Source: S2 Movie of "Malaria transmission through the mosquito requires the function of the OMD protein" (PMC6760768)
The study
The authors delete the gene PBANKA_0407300 in the rodent malaria parasite Plasmodium berghei and compare knockout and wild-type (WT) parasites in blood and mosquito stages. Ookinetes are the motile, invasive form that develops in the mosquito midgut after a blood meal.

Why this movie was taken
It is part of a live gliding motility assay on ookinetes. It shows the second, independently made knockout clone (cl2); S1 Movie is the WT counterpart. A 20-hour in vitro ookinete culture was mixed 1:1 with Matrigel on a glass slide and filmed on a Zeiss Axiovert 200 microscope. Single panel, greyscale transmitted light, with no fluorescent marker described. The printed clock runs from 00:00 to 08:15 (read as min:s) over 100 frames, so about 5 s per frame. Scale bar 20 µm. The genotype is not printed in the frames; it comes from the caption and file order. The paper does not point out which object is the ookinete or say what the many round cells are.

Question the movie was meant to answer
What, if any, movement or shape change do knockout ookinetes show in Matrigel over this period?

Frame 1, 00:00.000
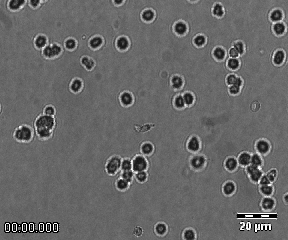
The likely subject is a single ookinete, the polarised cell into which a fertilised zygote develops and which must cross the mosquito midgut wall. The best candidate is the slender, tapered cell lying alone near the centre, about 10 µm long, which fits an ookinete. Its darker granules may include haemozoin, the pigment left from haemoglobin digestion. The surrounding round cells, roughly 5–6 µm across, are probably red blood cells carried over from the culture blood, though some could be unfertilised female gametes or zygotes that never elongated. The faint rings may be lysed red-cell ghosts.

Ookinetes have no flagella or cilia. In other work, they secrete adhesins such as CTRP from apical micronemes, and an actin–myosin motor beneath the plasma membrane drives these rearward, pushing the cell forward. Matrigel supplies something to grip, and wild-type P. berghei ookinetes typically glide several micrometres per minute in it, so eight minutes is ample to reveal travel.

The experiment asks whether that machinery still works without PBANKA_0407300. The candidate already has an elongated form, suggesting that the knockout can complete at least the outward shape change from zygote. One frame cannot show whether it moves or which end leads; the stationary blood cells, if they stay put, will serve as references for drift.

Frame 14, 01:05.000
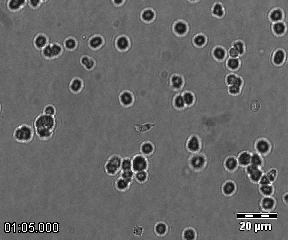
The candidate ookinete does not glide in this first minute. It keeps its place and angle relative to the surrounding blood cells, which also hold still, so the gel is not drifting. It shows no clear bending, turning or change of outline either. At about 5 µm per minute, near the 5.8 µm per minute reported for wild type in Matrigel (cited in PMC4286792), it would have moved roughly half its own length, which would be obvious here.

The motor may be inactive, or it may be running without adhesins to couple it to the Matrigel. The cell could also be pausing, or be dead. Its weak contrast is no argument against it being an ookinete: the gliding cell in the WT movie is just as thin, granular and faint beside the dense blood cells. A small tapered cell at the edge of the right-hand cluster is another possible parasite, and it stays put too. One minute cannot separate a gliding defect from a pause.

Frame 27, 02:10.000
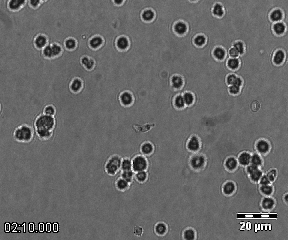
The candidate ookinete still does not glide, but its front begins to change shape towards the end of this minute. The end facing the left-hand blood cells, blunt and notched until now, narrows and reaches about 0.3 µm further, while the opposite tip stays put. The step is small, but neighbouring blood cells and the faint ghost-like ring hold both their places and their sharpness, so neither gel drift nor refocusing explains it.

This could be a weak flex, or the start of a roll that brings a different side of a curved cell into view, with some force produced but not yet converted into forward travel. Passive settling of this one cell in the gel would also fit, so it does not show that the cell is alive. Two minutes without progress makes a brief pause less likely, but does not exclude one. The tapered cell in the right-hand cluster also remains in place.

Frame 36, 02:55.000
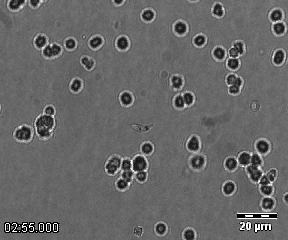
The candidate ookinete now creeps forward and reshapes. Both tips and the dark granules move about 0.5–0.6 µm toward the left-hand blood cells, while neighbouring blood cells hold to within 0.1 µm, so the whole body travels rather than stretching. The pace rises through the interval, to nearly 1 µm per minute in the last 15 seconds. The notched front smooths into a pale, tapered lobe, and the body's long axis swings by roughly 8°. The ghost-like ring and blood cells keep their sharpness, so this is a real roll, flex or turn of the cell.

The front's earlier narrowing now looks like the start of this advance, since the direction matches and the trailing end has followed. Travel along the body axis combined with a roll favours a living cell whose motor partly engages the Matrigel, as ookinetes elsewhere move in a helical path (PMC4286792). The pace is well below wild-type gliding, though it may still be starting up. Passive settling of one loosely held cell is less likely but not excluded. Which end is apical remains uncertain.

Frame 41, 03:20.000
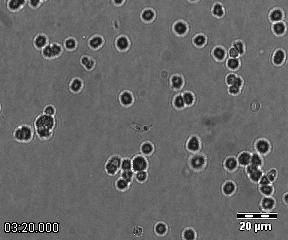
The candidate ookinete keeps creeping, at its fastest so far: its granules move about 0.5 µm further toward the left-hand blood cells in 25 seconds, or 1.2 µm per minute. Neighbouring blood cells hold to within 0.1 µm, so the step is well above measurement error. The trailing tip follows by about 0.4 µm. Progress in the same direction for over a minute fits a motor that grips the Matrigel weakly. Even so, this is only about a fifth of the 5.8 µm per minute reported for wild type in Matrigel (cited in PMC4286792). Slow passive settling of this one cell remains an alternative.

The body looks fainter and its granules are more clearly separated. Its long axis has tilted a few degrees further, continuing the earlier swing. The ghost-like ring and the blood cells do not change, so refocusing is not the cause; a slow roll about the long axis, or the cell moving slightly up or down in the gel, fits better. The tapered cell in the right-hand cluster stays put.

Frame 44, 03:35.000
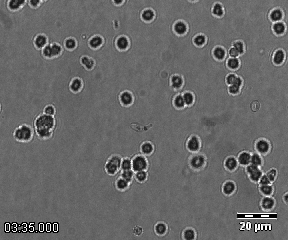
The candidate ookinete almost stalls in these 15 seconds. Its granules advance less than 0.1 µm, against about 0.3 µm had the previous pace continued, and its trailing tip barely moves; only the pale front edges forward by perhaps 0.2 µm. Neighbouring blood cells hold still. If a motor drove the preceding creep, its grip on the Matrigel is intermittent; a cell settling passively could also slow like this, and so short an interval cannot tell them apart.

The cell keeps its shallow crescent shape, with an upturned trailing end, and shows no fresh flex or turn. The ghost-like ring and blood cells keep their contrast, so the earlier reshaping has persisted and was not a passing focus effect. The tapered cell in the right-hand cluster stays attached at the same place, with no sign of gliding.

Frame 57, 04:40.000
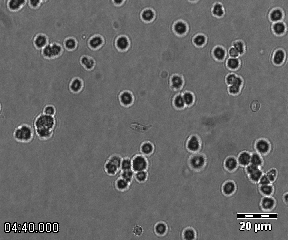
The candidate ookinete continues to creep, more slowly: over 65 seconds its granules and front move 0.4–0.5 µm toward the left-hand blood cells and its trailing tip about 0.7 µm, while neighbouring blood cells hold to within 0.1 µm. That is about 0.4 µm per minute, where a typical wild-type speed from other work would give more than 5 µm, half the cell's length.

The trailing end becomes less upturned, the long axis tilts a few degrees further and the body grows fainter. The ghost-like ring and blood cells look unchanged, so the cell itself is reorienting, probably by a slow roll or a slight tilt in the gel. Advance and reorientation together fit a motor that is weak, or poorly coupled to adhesins, better than one that is switched off. Passive settling of a dead cell could still do this, and nothing here tests viability. The tapered cell in the right-hand cluster stays attached and does not move.

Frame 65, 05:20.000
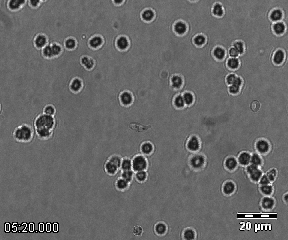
The candidate ookinete has nearly stopped. Over these 40 seconds its granules advance only about 0.15 µm toward the left-hand blood cells, roughly 0.2 µm per minute, and its front does not clearly advance. At the wild-type speed assumed earlier, it would have covered more than 3 µm. Its tilt changes by at most a few degrees, and I see no convincing new flex or turn.

The creep has therefore slowed from about 1 µm per minute at its peak without reversing. A motor gripping the Matrigel weakly and intermittently could produce that, but so could an inert cell settling towards rest; either way the rate is far below productive gliding. The tapered cell in the right-hand cluster also stays attached, without bending or moving away. Neither cell is shown to be alive, so the poor movement cannot yet be assigned to loss of PBANKA_0407300.

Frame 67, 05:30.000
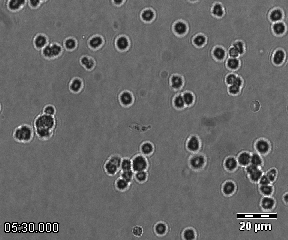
The candidate ookinete does not visibly glide in these 10 seconds: both tips and the dark granules stay within about 0.2 µm of their places relative to the neighbouring blood cells. At the wild-type speed assumed earlier it would have covered just under 1 µm, so so short a stop adds little by itself.

Its outline fades in the last 5 seconds, leaving mainly the granules, but this is not lysis or a flex. At the same moment the ghost-like ring loses part of its rim, a small granular cell near the lower edge sharpens, and the rims of blood cells across the field change, so the focal plane has shifted.

The fading shows that the body is thin and bends light weakly, unlike the dense blood cells. That need not mean it is dead or emptied: the gliding ookinete in the WT movie is similarly faint and granular. The denser tapered cell in the right-hand cluster stays attached, without bending.

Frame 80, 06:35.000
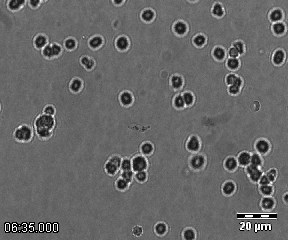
The candidate ookinete still creeps very slowly. In 65 seconds its granules move about 0.2 µm toward the left-hand blood cells, which hold to within 0.1 µm, whereas the wild-type speed assumed earlier would give more than 5 µm. The step is small but repeats the direction of every earlier one. A motor slipping on poorly anchored adhesins could cause such a one-way creep; so could passive settling of a thin cell held loosely in the gel.

The shifted focus persists: the ghost-like ring keeps its incomplete rim and the small granular cell near the lower edge stays sharp. The candidate therefore still shows mostly granules, with only a faint outline at the front, and its shape cannot be compared fairly with the earlier crescent. I see no convincing bend or turn. The tapered cell in the right-hand cluster stays attached, without reshaping. Neither cell is shown to be alive, so the slow movement cannot yet be pinned on the missing gene.

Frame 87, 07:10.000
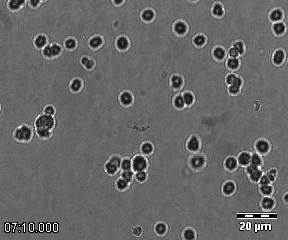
The candidate ookinete slips forward a little more: over 35 seconds its granules move about 0.2 µm toward the left-hand blood cells, while its trailing tip moves about 0.1 µm. The wild-type speed assumed earlier would have carried it about 3 µm. Its rate, up to 0.4 µm per minute, is no lower than before, so the very slow creep has not ended. Occasional weak motor slips on the Matrigel would fit, and so would passive settling.

Its leading end fades and looks slightly shorter. The ghost-like ring does not change in this interval, so a further focus shift is not the obvious cause; the thin front may be tilting or rolling out of the focal plane. It is too faint to call this a retraction.

The tapered cell in the right-hand cluster stays attached, with no bend, change of outline or steady change inside it, so it gives no sign of a working motor or of being alive.

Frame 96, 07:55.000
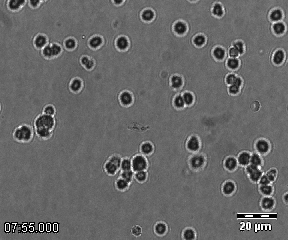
The candidate ookinete makes almost no headway. In 45 seconds its granules and trailing tip advance about 0.1 µm toward the left-hand blood cells, whereas the wild-type speed assumed earlier would have carried it nearly 4 µm. Its leading end is faintly visible again at full reach, so the shortening at 07:10 was not a lasting retraction. The forward granules line up more along the body, perhaps as the cell rolls slightly, but it shows no clear bend.

The steps so far add up to about 2.5 µm in almost eight minutes, where the ookinete in the WT movie glides more than 30 µm. No other cell shares this displacement: dense blood cells hold to within 0.1 µm, and the small granular cell near the lower edge shows no shift beyond noise. Bulk drift is therefore excluded, leaving a weakly slipping motor or passive movement of this cell alone.

The tapered cell in the right-hand cluster stays attached and unchanged. Neither candidate is shown to be alive, so a gliding defect remains only one explanation.

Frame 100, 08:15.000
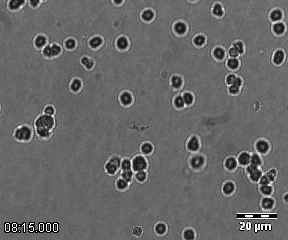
The candidate ookinete ends the movie nearly still. In these last 20 seconds its granules move less than 0.1 µm relative to the blood cells and its leading end stays faint. The tapered cell in the right-hand cluster stays attached and unchanged.

Over the whole eight minutes, the candidate has crept about 2.5 µm along its own axis, with most of the faster movement between 02:10 and 03:35, and has rolled or turned as it did so. In the WT movie an ookinete of similar size and faintness glides about 37 µm, turning as it goes. If this candidate is a living knockout ookinete, it has completed much of its shape change but turns little motor force into travel, whether through a weak motor, too few adhesins or poor coupling between them. A dying cell, or one settling passively, could look similar. Linking the slow movement to PBANKA_0407300 needs more cells of both genotypes and a viability check.

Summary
The likeliest ookinete is the lone, slender, roughly 10 µm cell near the middle of the field. It resembles the gliding cell of the WT movie in size, faintness and granules, though its identity and viability are unconfirmed. In other work, ookinetes glide when a sub-membrane actin–myosin motor pulls secreted adhesins rearward against the Matrigel. This cell holds still at first (00:00–02:00). Around 02:10 its notched front starts to narrow, and by 03:35 it has moved about 1.2 µm, peaking near 1 µm per minute, while its front smooths and its long axis swings by over 10°. It then creeps on more slowly, about 0.3 µm per minute, almost stopping by 08:15. It finishes about 2.5–3 µm from its start, while neighbouring blood cells hold to within 0.1 µm. At 05:30 the focal plane shifts and stays shifted, so its outline fades to granules. The tapered cell in the right-hand cluster stays attached.

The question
The movie answers partly. The candidate knockout ookinete creeps a net 2.5–3 µm, paler end first, in 8 min 15 s, and reorients by about 16° by 05:10, best seen by comparing 02:10, 02:55, 03:20 and 04:40, all before the focus shift. It shows no sustained fast glide or circling. The WT ookinete in its counterpart movie travels about 37 µm net in the same time (about 4.5 µm per minute), turning and changing shape. The candidate is thus far slower than that cell. Its reshaping is real, but a roll, flex or tilt cannot be told apart. Weak or intermittent gliding fits; passive displacement is not excluded. One cell per genotype cannot show that deleting PBANKA_0407300 slows gliding.

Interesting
1. The candidate moves and reorients together, then slows without reversing, while blood cells and the equally faint ghost-like ring stay put. This rules out bulk flow and could mean a motor with poor grip. A small rod-like body near the upper blood cells also keeps changing its tilt, so loose bodies can move passively in this gel. Sure of the movement, unsure of its cause. Test: track many cells of both genotypes with and without cytochalasin D, and stain for CTRP.

2. The candidate grows fainter between 02:10 and 05:20 while the ghost-like ring and blood cells keep their contrast, so this earlier fading belongs to the cell; the loss at 05:30 is focus. It may be rolling, moving up or down, thinning or dying. Fairly sure of the timing, unsure of the meaning. Test: z-stacks with a viability dye and a surface marker such as P28.

3. The large body at the left of the central cluster looks like two overlapping cells. A pale patch in its upper part and a dark ring in its lower part become gradually clearer over the first two to four minutes, with stable focus, and persist. The two may be sliding or settling against each other, or one cell's contents redistributing. Fairly sure of the change, unsure of its meaning. Test: membrane and DNA dyes, filmed at higher magnification.

